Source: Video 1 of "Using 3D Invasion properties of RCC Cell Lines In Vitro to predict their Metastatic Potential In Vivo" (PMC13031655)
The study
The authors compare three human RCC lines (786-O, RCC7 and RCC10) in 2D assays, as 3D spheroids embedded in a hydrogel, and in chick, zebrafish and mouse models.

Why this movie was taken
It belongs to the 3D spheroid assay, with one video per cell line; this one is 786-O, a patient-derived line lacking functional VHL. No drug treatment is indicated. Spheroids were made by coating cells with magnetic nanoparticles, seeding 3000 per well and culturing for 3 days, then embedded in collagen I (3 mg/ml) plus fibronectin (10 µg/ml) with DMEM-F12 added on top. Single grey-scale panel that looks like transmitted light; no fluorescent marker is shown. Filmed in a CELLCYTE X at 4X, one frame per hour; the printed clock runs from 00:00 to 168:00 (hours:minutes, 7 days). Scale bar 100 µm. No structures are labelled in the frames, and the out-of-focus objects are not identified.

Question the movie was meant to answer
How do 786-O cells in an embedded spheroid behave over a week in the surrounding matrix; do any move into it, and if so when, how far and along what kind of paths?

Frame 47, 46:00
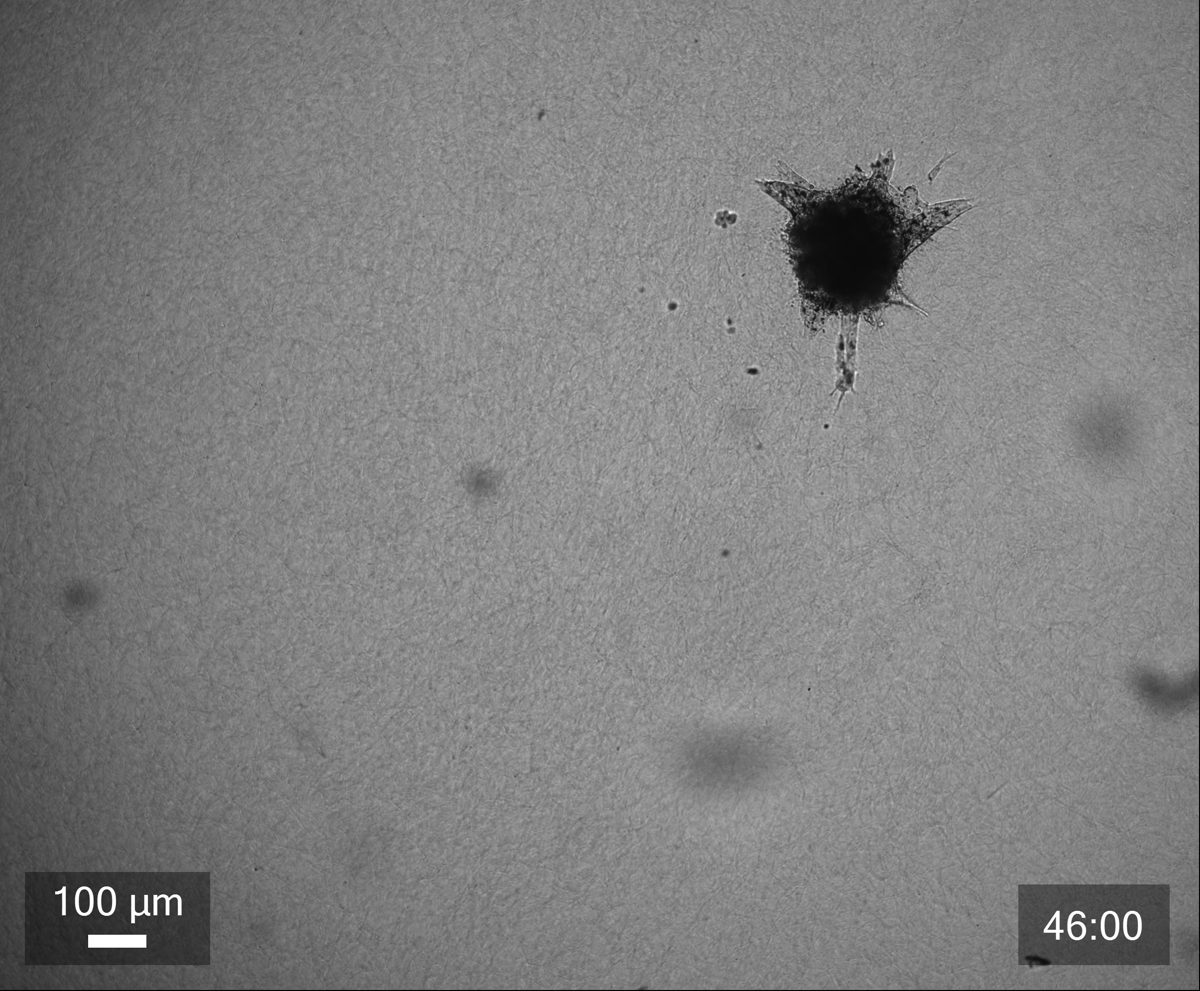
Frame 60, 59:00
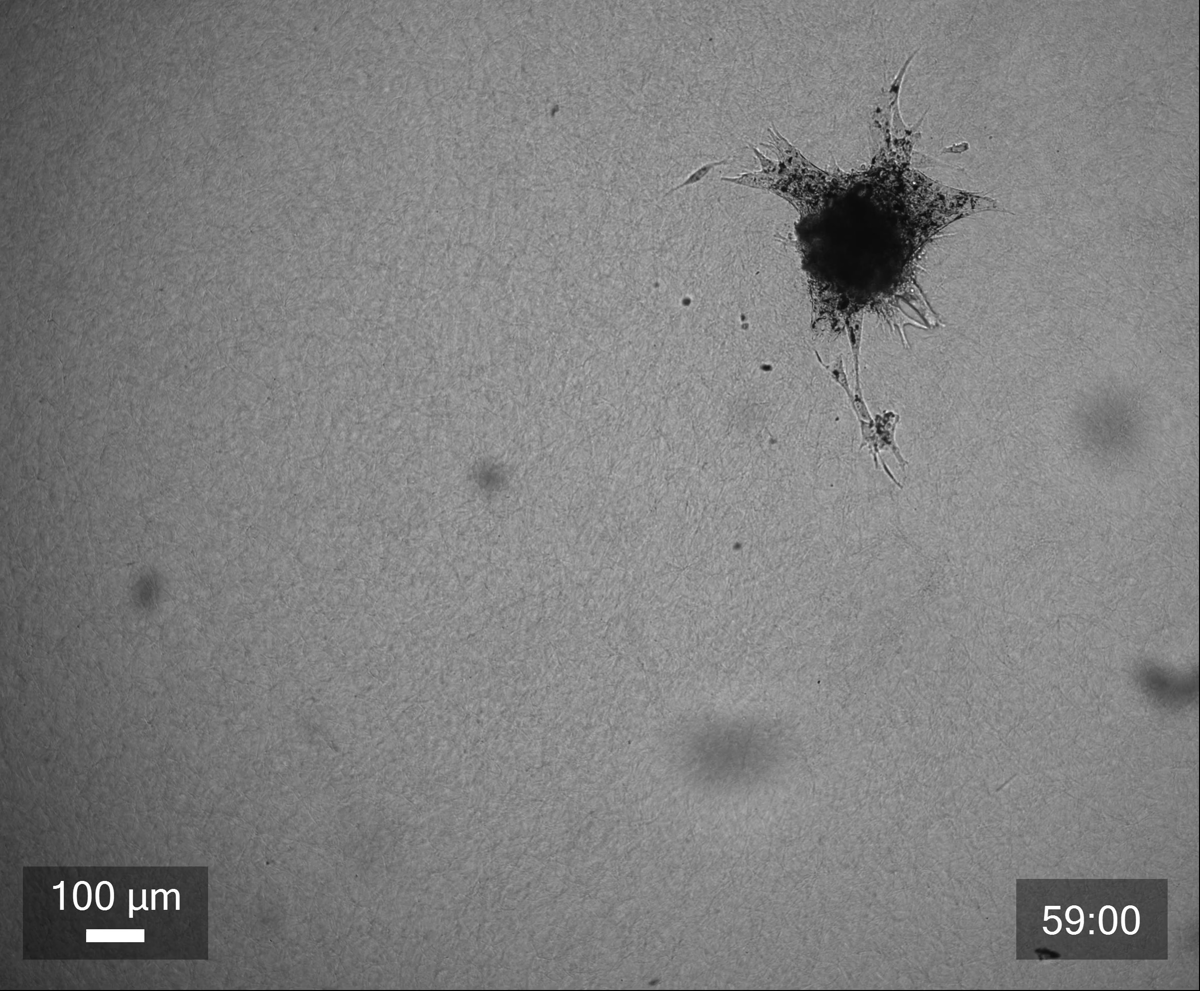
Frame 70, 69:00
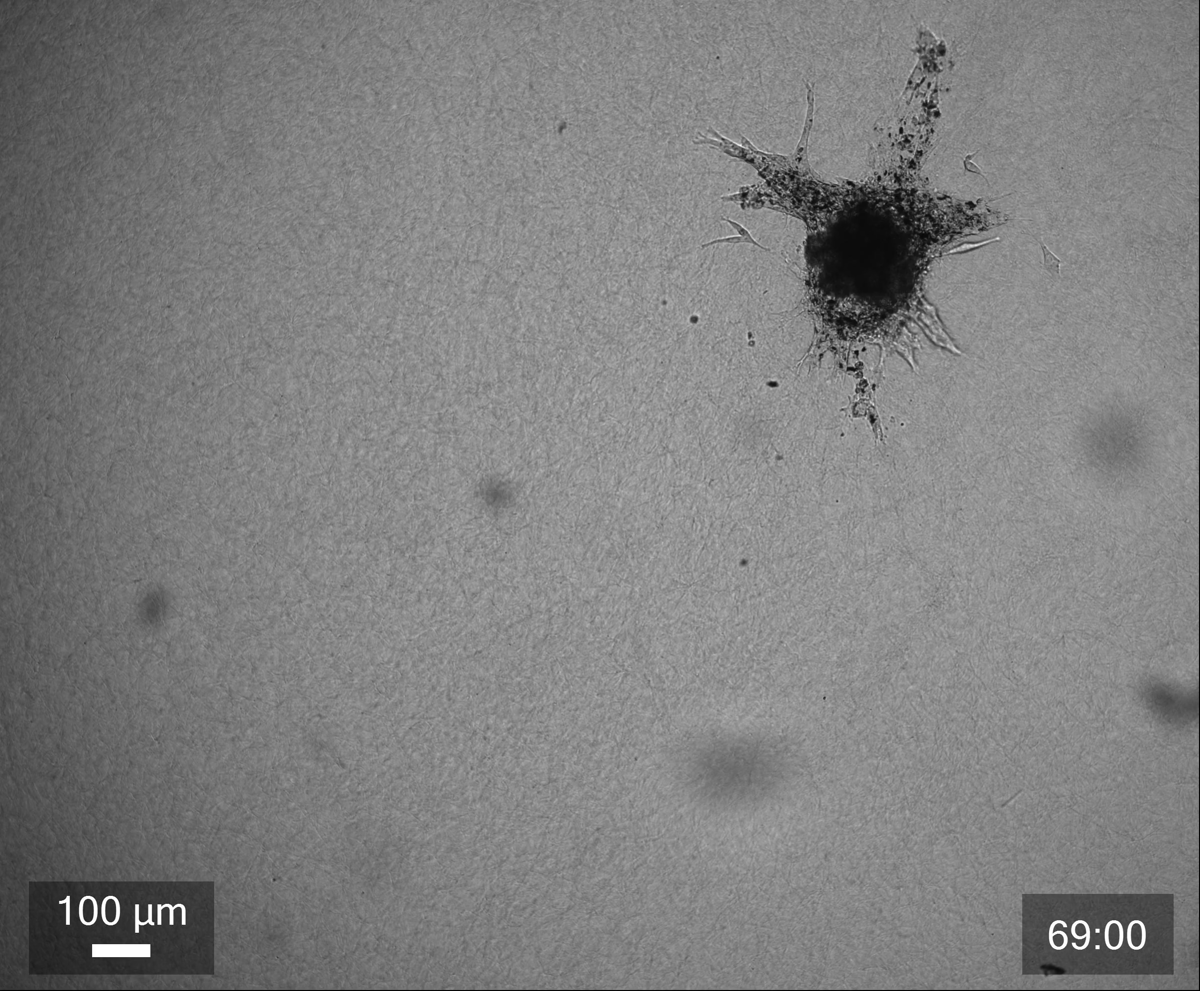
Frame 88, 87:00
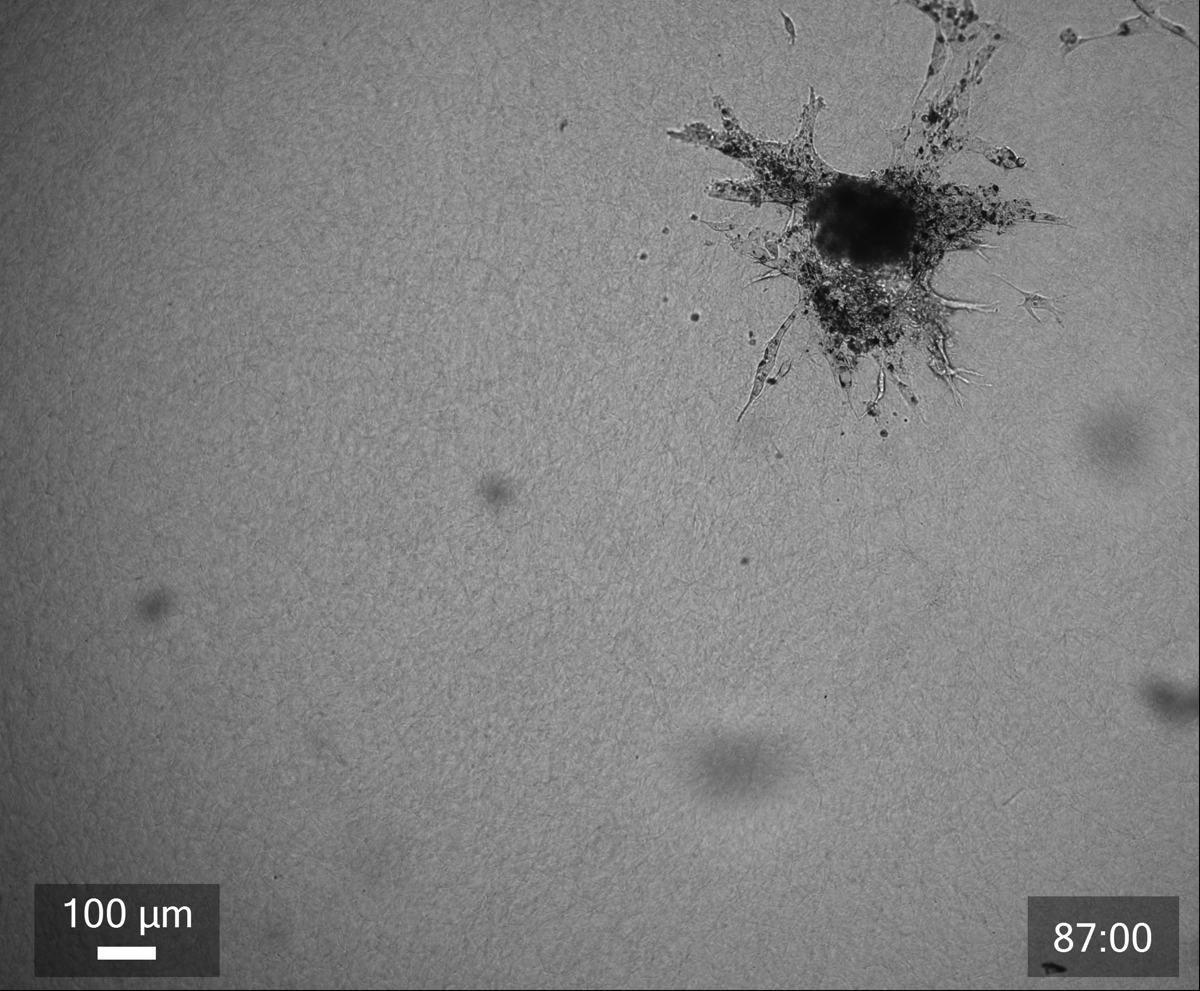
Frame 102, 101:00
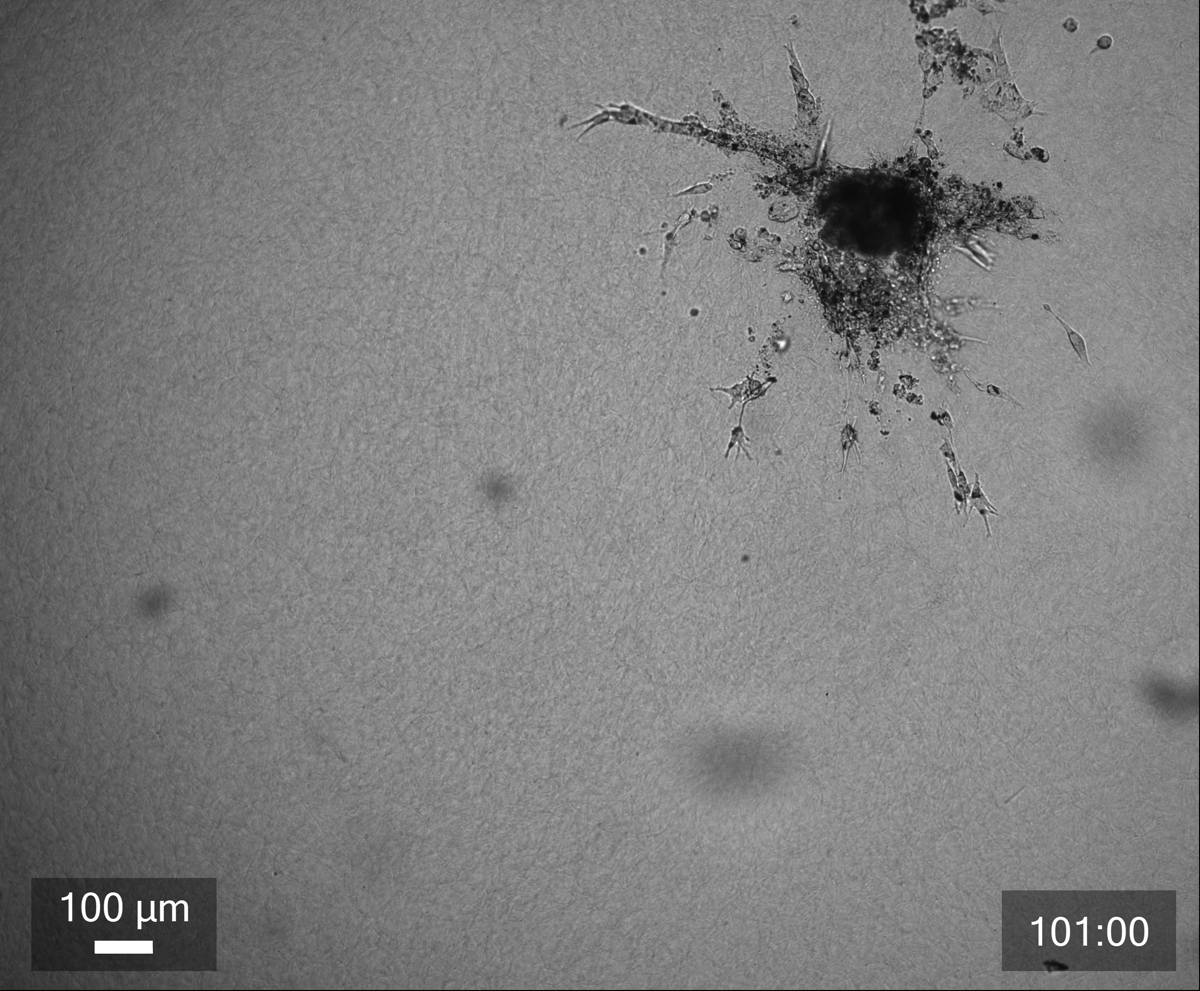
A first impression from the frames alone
The spheroid splits internally: a crescent-shaped clearing separates a rigid core from a granular lower shell. Seen: near 67:00 a translucent crescent appears inside the former outline, not at its edge. By 72:00-81:00 a dark granular arc lies below it, joined to the core at the sides, and the core has moved upward as a compact oval. The arc later becomes a granular lobe. Cells simply leaving from the surface should thin the margin first. Inference: the outer invasive shell may delaminate from a cohesive or dead core, pulled by opposing upper and lower strands; alternatively an inner zone died and cleared, or dense particles were redistributed.

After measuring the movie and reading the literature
Tumour ball's dark core slides off its shell
In one kidney-cancer cell ball embedded in collagen, a crescent-shaped pale gap opened between the dark core and cells that stayed at the old lower boundary, and the core then slid about 60 micrometres away as the gap filled with loose material.

The first reader saw a 786-O spheroid split internally. The split is real in the image of this one spheroid. Its cause is untested: no optical sections, viability or adhesion labels, or force measurement exist, and I did not measure strand growth against core motion.

Until frame 64 the lower spheroid is dark. A pale crescent appears at frames 66-68, becomes a sharp gap bounded below by a dark arc at frames 72-83, and fills with granular material after about frame 84. Brightness between core and arc rises from about 50-70 to about 120. An enclosed hole, absent at all sampled frames to 62, is detected from 68.

After drift correction, the core's own texture is at rest in frames 43-64 and has moved up 36 px, or 63 µm, by frame 91. Five of six smaller patches moved up 27-45 px; one went largely sideways. The arc stayed near the original lower outline, and gel debris beside and below moved 3 px at most. So the core leaves a stationary shell. The shell is not pulled down by a lower strand, whose stalk was lost by about frame 64.

The timing limits this reading. By frame 72 the gap was already bright and the lower edge had receded 26 px, while texture had moved only 12-19 px by frame 73. Most of the slide, frames 79-91, came later, while the gap was filling. The opening is therefore a mixture of edge loss and core shift. Cells emptying the underside is a serious rival, and inner death is possible: the paper's day-7 live/dead image has red in the centre of another 786-O spheroid. One focal plane cannot tell an empty gap from thinning.

An opening appears clearly in 1 of 5 other movies, RCC7 Video 2, where core motion was not tracked. Neither of the two other 786-O movies shows it clearly. RCC10 and RCC7-CTRL do not, although the detector reaches 246 px in RCC10 against 419 px here. No claim about cell line or drug follows.

The paper measures invasion; I found no mention of core displacement or separation in the passages, Figs 1 and 5, or supplements read. The nearest paper I opened, PMC13768457, describes regional compaction and matrix pulling, not a core leaving its shell. I score it as a modest new case of a known kind.

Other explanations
1. Ordinary emptying or thinning of the underside by cells moving out (0.28). For: the gap opens before most core translation and the edge recedes further than the texture moves; granular cells spread below. Against: the outer arc stays dark while the inner zone brightens, and the interior texture later moves about 63 µm. It surely contributes early.
2. Death and clearing of an inner zone (0.1 as main cause). For: Fig. 1A shows dead-cell red in the centre of a different 786-O spheroid at day 7. Against: the gap lies between core and edge and the core moves. A dead cohesive core remains compatible with the main explanation.
3. Redistribution of magnetic particles (0.04). For: cells were coated with NanoShuttle and dark grains are seen in strands. Against: texture translates as a body. Particles may exaggerate how dark the core looks.
4. Focus, stage or display artefact (0.03). Against: drift removed, gel debris sharp and fixed while the core moved. Core tilt or rotation in z is not excluded.

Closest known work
Nearest opened: PMC13768457 (passages), MDA-MB-231 spheroids in basement-membrane gel. Same: regional asymmetry, compaction, matrix drawn toward the core where protrusions form. Differs: compaction is of peripheral aggregates before invasion; no core leaving a stationary shell in the passages read. What remains as new is only the one-sided gap and core shift in this spheroid.
PMC13031655 (source, opened): same movie; reports invasion only.
Listings or abstracts only, not opened: PMC10008632, contractile force opens a hole in a flat smooth-muscle sheet, modelled as brittle fracture (same kind of rupture; 2D, non-cancer). PMC4791242, fibrosarcoma spheroids exert large contractile forces, round core and aligned periphery. PMC11078555, tissue surface tension versus bipolar contractility in escape from spheroids. PMC7192581, collective contractile forces in collagen. PMC10517165, RCC tumoroid model.

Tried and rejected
Symmetric splitting: rejected, arc stationary. Lower strand as driver: rejected, stalk lost by about frame 64. Stage drift: removed. Threshold outline as the measure of core motion: biased by edge loss, so interior texture was tracked. Band area after frame 82: counts the granular lobe. RCC7-CTRL gap at frames 28-34: gel outside the spheroid encircled by migrating cells. Dependence on cell line or TGF-beta: rejected, one spheroid each and some movies shorter. Core slide as the sole cause of the gap: rejected, the gap was bright by frame 72 with only 12-19 px of texture motion. Not done: strand growth against core motion, core tracking in RCC7.

